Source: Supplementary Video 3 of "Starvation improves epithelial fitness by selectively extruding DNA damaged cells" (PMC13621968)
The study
The authors culture sheets of epithelial cells, switch them from complete medium to a salt solution without glutamine or serum (HBSS, "starvation"), film the cells live, and test which signalling and autophagy steps are involved in how they respond.

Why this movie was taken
It is part of the tests of autophagic flux, that is, whether autophagosomes fuse with acidic lysosomes. MDCKII cells (dog kidney epithelium) stably express mCherry-GFP-LC3 and are in HBSS. LC3 marks autophagosomes. Puncta with both green and red signal look yellow; in an acidic lysosome the GFP is quenched and puncta look red. One panel, confocal fluorescence, no membrane or nuclear marker stated. A companion movie shows another cell of the same line in HBSS. One frame per min; the printed clock (h:min:s) runs from 00:00:00 to 00:26:00. How long the cell had been starved at clock zero is not stated for the movie. Some frames of the file are repeats. Scale bar 10 µm.

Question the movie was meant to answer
During starvation, does the colour of the LC3 puncta in this cell change or stay the same, and what happens to the cell's shape and position meanwhile?

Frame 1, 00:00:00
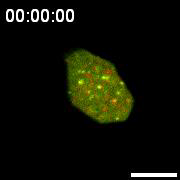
This MDCKII kidney epithelial cell is already carrying autophagosomes at clock zero, and most appear not yet acidified. Starved epithelial cells generally lower mTORC1 activity, which frees the ULK1 complex to start autophagosome formation. Cytosolic LC3 is then joined to lipid on the growing membrane, so the diffuse reporter gathers into puncta. Fusion with lysosomes normally acidifies the compartment and lets hydrolases digest the cargo, returning amino acids to the cell. GFP is quenched at that pH while mCherry persists, so the tandem reporter separates autophagosomes from autolysosomes, and the movie asks whether that conversion proceeds.

Here a soluble LC3 pool fills the cell, and roughly ten puncta stand out from it. The brightest, mostly in the central cytoplasm, carry both GFP and mCherry; one or two near the broader end lean toward mCherry and may be acidified already. The blocky mCherry-rich patches are too distorted by compression to count as autolysosomes. One frame cannot tell whether the double-labelled structures are new or stalled before fusion.

The cell is angular and elongated, about 19 by 12 µm, with no blebs. Its straight edges probably abut neighbours that are not visible in these channels, so it looks like a cell still seated in the sheet.

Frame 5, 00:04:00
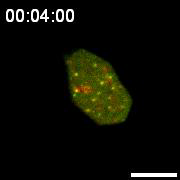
The cell keeps its autophagosomes moving, but shows no clear wave of acidification over these four minutes. Its puncta change position and brightness from minute to minute, too much to follow most of them individually. Dynein and kinesin probably carry them along microtubules, while others drift through the confocal plane. By 4 min about a dozen smaller, dimmer puncta are scattered through the cytoplasm, and most still carry both GFP and mCherry, so their lumens have probably not become acidic enough to quench GFP.

The possible exception lies beside one flank, where mCherry-rich signal accompanies a double-labelled punctum from 2 min onward. An autolysosome may be docked there, but compression smears the patch too much to establish fusion. Diffuse LC3 dims too; because the puncta do not brighten in return, bleaching or focus explains this better than recruitment to membranes.

The cell stays angular and in place, with no rounding or blebbing.

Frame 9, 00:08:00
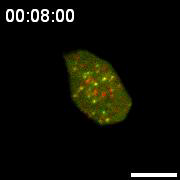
The cell still holds a population of double-labelled autophagosomes after eight minutes, with no sustained shift toward acidified ones. The count of distinct puncta rises only from about a dozen to perhaps fifteen, which focus could explain. Puncta sit slightly deeper in the cytoplasm at 7 to 8 min than at 6 min, but no deeper than at 4 min, about 2.4 µm from the edge on average. The frames therefore show reshuffling and no net dynein-driven gathering toward the centre, where lysosomes of starved cells often collect and most fusion occurs (PMC7010707). A bright pair near one flank at 5 and 6 min is weaker by 7 min without leaving a clear mCherry-only remnant.

A few compact mCherry-rich spots appear centrally at 8 min and could be autolysosomes, but they have no clear precursor a minute earlier and look partly blocky from compression. The flank patch I suggested might be a docked autolysosome broke up by 5 min, so that reading is now weak. Persistent double labelling fits slow fusion or acidification, but also steady replacement by new autophagosomes.

The cell keeps its angular outline and position.

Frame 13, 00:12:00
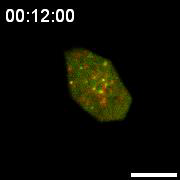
The cell keeps most of its visible LC3 compartments double-labelled through 12 minutes, so acidification is still not overtaking the autophagosome population. Distinct puncta fall from about fifteen to nine or ten, undoing the small rise I noted at 8 min, so that rise was probably fluctuation or focus. If fusion and GFP quenching had removed the missing ones, mCherry-only puncta should have accumulated, and none clearly do.

The compact mCherry-rich spots from 8 min do not persist as discrete bodies. An mCherry-rich area does recur in the central to broader part of the cell, and could hold clustered autolysosomes, but its shape changes every minute and compression makes it unreliable.

Two bright double-labelled puncta in the broader half at 11 min are gone a minute later, when another stands out more centrally. Motor-driven transport could cover those 2 to 3 µm, but their identity is uncertain.

The cell remains angular and essentially in place.

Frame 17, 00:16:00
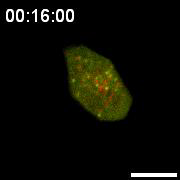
The cell now gives its best candidate for autophagosome-to-lysosome conversion, though only in one central cluster and with incomplete quenching. Double-labelled puncta there at 12 min give way to a tight group leaning toward mCherry at 13 min, then to a single bright body at 14 min. That body is unusually rich in mCherry, but it also carries a strong GFP peak in the same place, so much of it was probably not yet acidic. It could be several autophagosomes gathered together, perhaps with lysosomes. Over the next two minutes it breaks into a patch and then into mostly mCherry-rich fragments, and its GFP fades faster than its mCherry. Acid quenching would do this before hydrolases degrade the LC3 inside, yet both signals fall, so dispersal or a change of focus could account for part of it. The bright body makes the recurring central mCherry signal more credible than I allowed at 12 min, although puncta cannot be followed individually at one frame per minute.

Elsewhere about ten puncta remain double-labelled, including some near the flanks, so any acidification is local rather than cell-wide. New autophagosomes could also be replacing converted ones. The cell keeps its angular outline and position, without rounding or blebbing.

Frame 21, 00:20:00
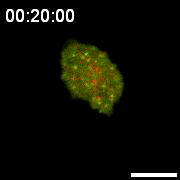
The cell now starts to lose its seat in the sheet, while its autophagosomes stay largely double-labelled. It keeps its angular outline to 17 min, softens at the corners by 18 min and is nearly oval at 19 min. As it rounds, its diffuse LC3 signal brightens by about a fifth, as if cytoplasm were being gathered up or lifted into the confocal plane. By 20 min its edge is ruffled. The formerly broad end has drawn in by about 2.5 µm, leaving a lobe beside a notch, while the narrow end pushes out by about 1 µm, so the whole cell has moved about 2 µm since 16 min, mostly in the last minute. Actomyosin contraction in this cell or in unseen neighbours probably drives this, as in early extrusion. Apoptotic blebbing or detachment could look similar, and a cell rising through the confocal plane would also change its outline.

Bright double-labelled puncta stand out at 18 and 19 min, and about fifteen are scattered through the cell at 20 min, some leaning toward GFP. The central mCherry-rich cluster does not grow into a lasting autolysosome population, so my conversion candidate at 16 min is weakened. The shape change therefore begins without visible cell-wide acidification.

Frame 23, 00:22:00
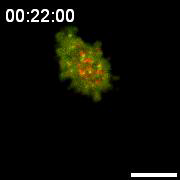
The cell is now blebbing all over and leaving its place. By 21 min round, LC3-filled blebs of roughly 1 to 2 µm bud from most of its margin. A minute later their arrangement has changed, and a faint fragment beside one flank is either a shed bleb or one joined out of plane. Strong actomyosin contraction probably raises cytoplasmic pressure until membrane lifts off the cortex. Such fast turnover makes focus drift an inadequate explanation for the ruffling at 20 min. The cell body also shifts about 3 µm away from the formerly broad end and narrows, as if its adhesions were giving way and neighbours perhaps pushing it. Extrusion and apoptosis both fit, and no caspase marker separates them.

Double-labelled puncta persist, including a very bright one at 21 min that is not identifiable at 22 min. Beside them mCherry-rich signal strengthens in the middle of the cell, from about 4% of its area at 20 min to 8% and then 14%. This region stays mCherry-rich when averaged over more than a micrometre, so compression alone does not explain it. Crowding of unconverted autophagosomes should raise both signals alike, so autolysosomes gathered centrally are now plausible. They may have formed in these minutes or have come together and into focus as the cell contracted.

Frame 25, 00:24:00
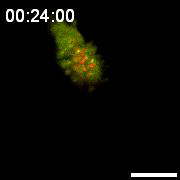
The cell becomes polarised as it shifts: a smooth lobe pushes out at its leading end while the trailing half keeps blebbing. By 23 min the lobe has replaced the blebs there, and by 24 min it extends roughly 3 µm beyond its 22 min position, as the trailing edge draws in by nearly as much. The cell therefore stays about 17 µm long while it travels about 1.5 µm per minute. Contraction at the rear probably drives cytosol forward into a weakly anchored region, because the lobe is smooth and bright with diffuse LC3. Squeezing by unseen neighbours fits too, as does tilting out of the sheet. The trailing blebs dim and shrink, either retracting or leaving the confocal plane.

The two ends now differ in mCherry-to-GFP ratio. The lobe carries GFP puncta about as densely as the rest at 23 min, though by 24 min the brightest lie in the trailing part. The mCherry-rich signal is confined to the trailing half, whose ratio is about a third higher than the lobe's. Its cluster travels with the cell through all three minutes and keeps its pattern from frame to frame, so some autolysosomes there are probable. Double-labelled puncta beside it show that conversion is incomplete.

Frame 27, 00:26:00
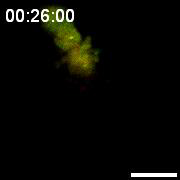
The cell is being drawn into two parts: the smooth lobe pushes roughly 2.5 µm further, the trailing end follows by about the same distance, and a waist forms between them by 25 min and persists at 26 min. A contractile band of actomyosin could be pinching the cell there, or it may be squeezing through a gap between unseen neighbours. The trailing half still blebs, with some blebs now longer and finger-like. Its dimmer, softer signal suggests that parts are leaving the confocal plane, as expected if the cell is lifting out, though extrusion and apoptotic break-up remain unseparated.

The mCherry-rich cluster shrinks at 25 min and is nearly gone at 26 min, leaving mixed signal. The trailing half that held it dims and softens at the same time, so the autolysosomes I thought probable may have moved out of focus. Leakage of lysosomes could also restore GFP, but nothing here reports it. Their presence is therefore neither confirmed nor ruled out. A bright double-labelled punctum remains in the lobe. Over the movie, then, the cell deforms and shifts with one brief mCherry-rich episode but no lasting conversion of its LC3 puncta to mCherry-only, which fits blocked or slow flux but does not prove it.

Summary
In starved epithelial cells, low mTORC1 activity generally lets ULK1 start autophagosome formation, and LC3 joins the growing membranes. Fusion with lysosomes then acidifies the contents, quenching GFP but sparing mCherry. This MDCKII cell already carried about ten bright LC3 puncta at 0 min, most with both signals. Through 16 min they moved and fluctuated between roughly nine and fifteen, while the cell kept its angular outline and place. An mCherry-leaning cluster at 13–16 min hinted at local acidification, but it still held strong GFP at 14 min and did not grow into a lasting population. The outline softened at 18 min, ruffled as the cell began to move by 20 min, and blebbed all over by 21–22 min. An mCherry-rich cluster then filled the middle and rear of the cell at 22–24 min and faded as that half dimmed and softened. A smooth lobe replaced the blebs at the leading end by 23 min, a waist formed by 25 min, and by 26 min the cell lay about 10 µm from its original place. Actomyosin contraction probably drove this, with or without pushing by unseen neighbours; in other epithelia an extruding cell signals through sphingosine 1-phosphate and its neighbours squeeze it out (PMC4337653). Extrusion is likely, but apoptosis is not excluded. The file's clock runs on to 35 min, with lobe, trailing body and round blebs still together and no return of the bright mCherry-rich patches.

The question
Partly answered. Most resolvable LC3 puncta kept both GFP and mCherry while the cell deformed and moved, with no lasting conversion to mCherry-only. The frames at 0, 8 and 16 min show double-labelled puncta in a seated cell; 22 min shows them in a blebbing, shifting cell, and 26 min shows one in the displaced lobe. The companion movie makes this informative: two cells of the same line, labelled non-extruding and also in HBSS, build mCherry-rich bodies that stay in place for most of 30 min, and their overall mCherry-to-GFP ratio rises by about a third. In this cell that ratio rises by only about a tenth by 26 min. The patches at 22–24 min, about 9–15% of the cell area, prevent a claim of no acidification, and compression alone does not explain them. Shape and position change clearly after 17 min. Blocked flux fits, but so do slow flux and replacement by new autophagosomes; one cell of each kind of movie is little evidence, and no lysosome-inhibited cell is shown.

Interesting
1. The cell waited at least 17 min in view, then went from angular to blebbing in about four. This could mean a contractility threshold, or a sudden loss of adhesion. The timing is clear, the cause is a guess. Test: image myosin light chain and E-cadherin reporters, inhibit ROCK, and add a caspase-3 sensor.

2. Blebbing became polarised, with a smooth lobe leading and blebs trailing from 23 min. From 22 to 26 min both ends advanced at about 1.5 µm per minute while the cell stayed about 17 µm long, so it moved as a whole. This resembles bleb-driven amoeboid movement, but confined zebrafish stable-bleb cells travel at about 17 µm per minute (PMC4328143), and squeezing by neighbours or tilting would look similar. Good confidence in the pattern, low in self-propulsion. Test: z-stacks with labelled neighbours, and laser ablation or myosin inhibition in one cell at a time.

3. mCherry-rich signal was confined to the trailing half at 23–24 min, where the mCherry-to-GFP ratio was about a third higher than in the lobe, although at 23 min the lobe held GFP puncta at similar density. Acidic compartments may be held back near the nucleus or on microtubules as cytosol flows forward, or the two ends may lie at different depths. Moderate confidence. Test: co-image LAMP1, microtubules and nucleus in z-stacks; LAMP1 would also show whether the mCherry-rich patches are lysosomal.

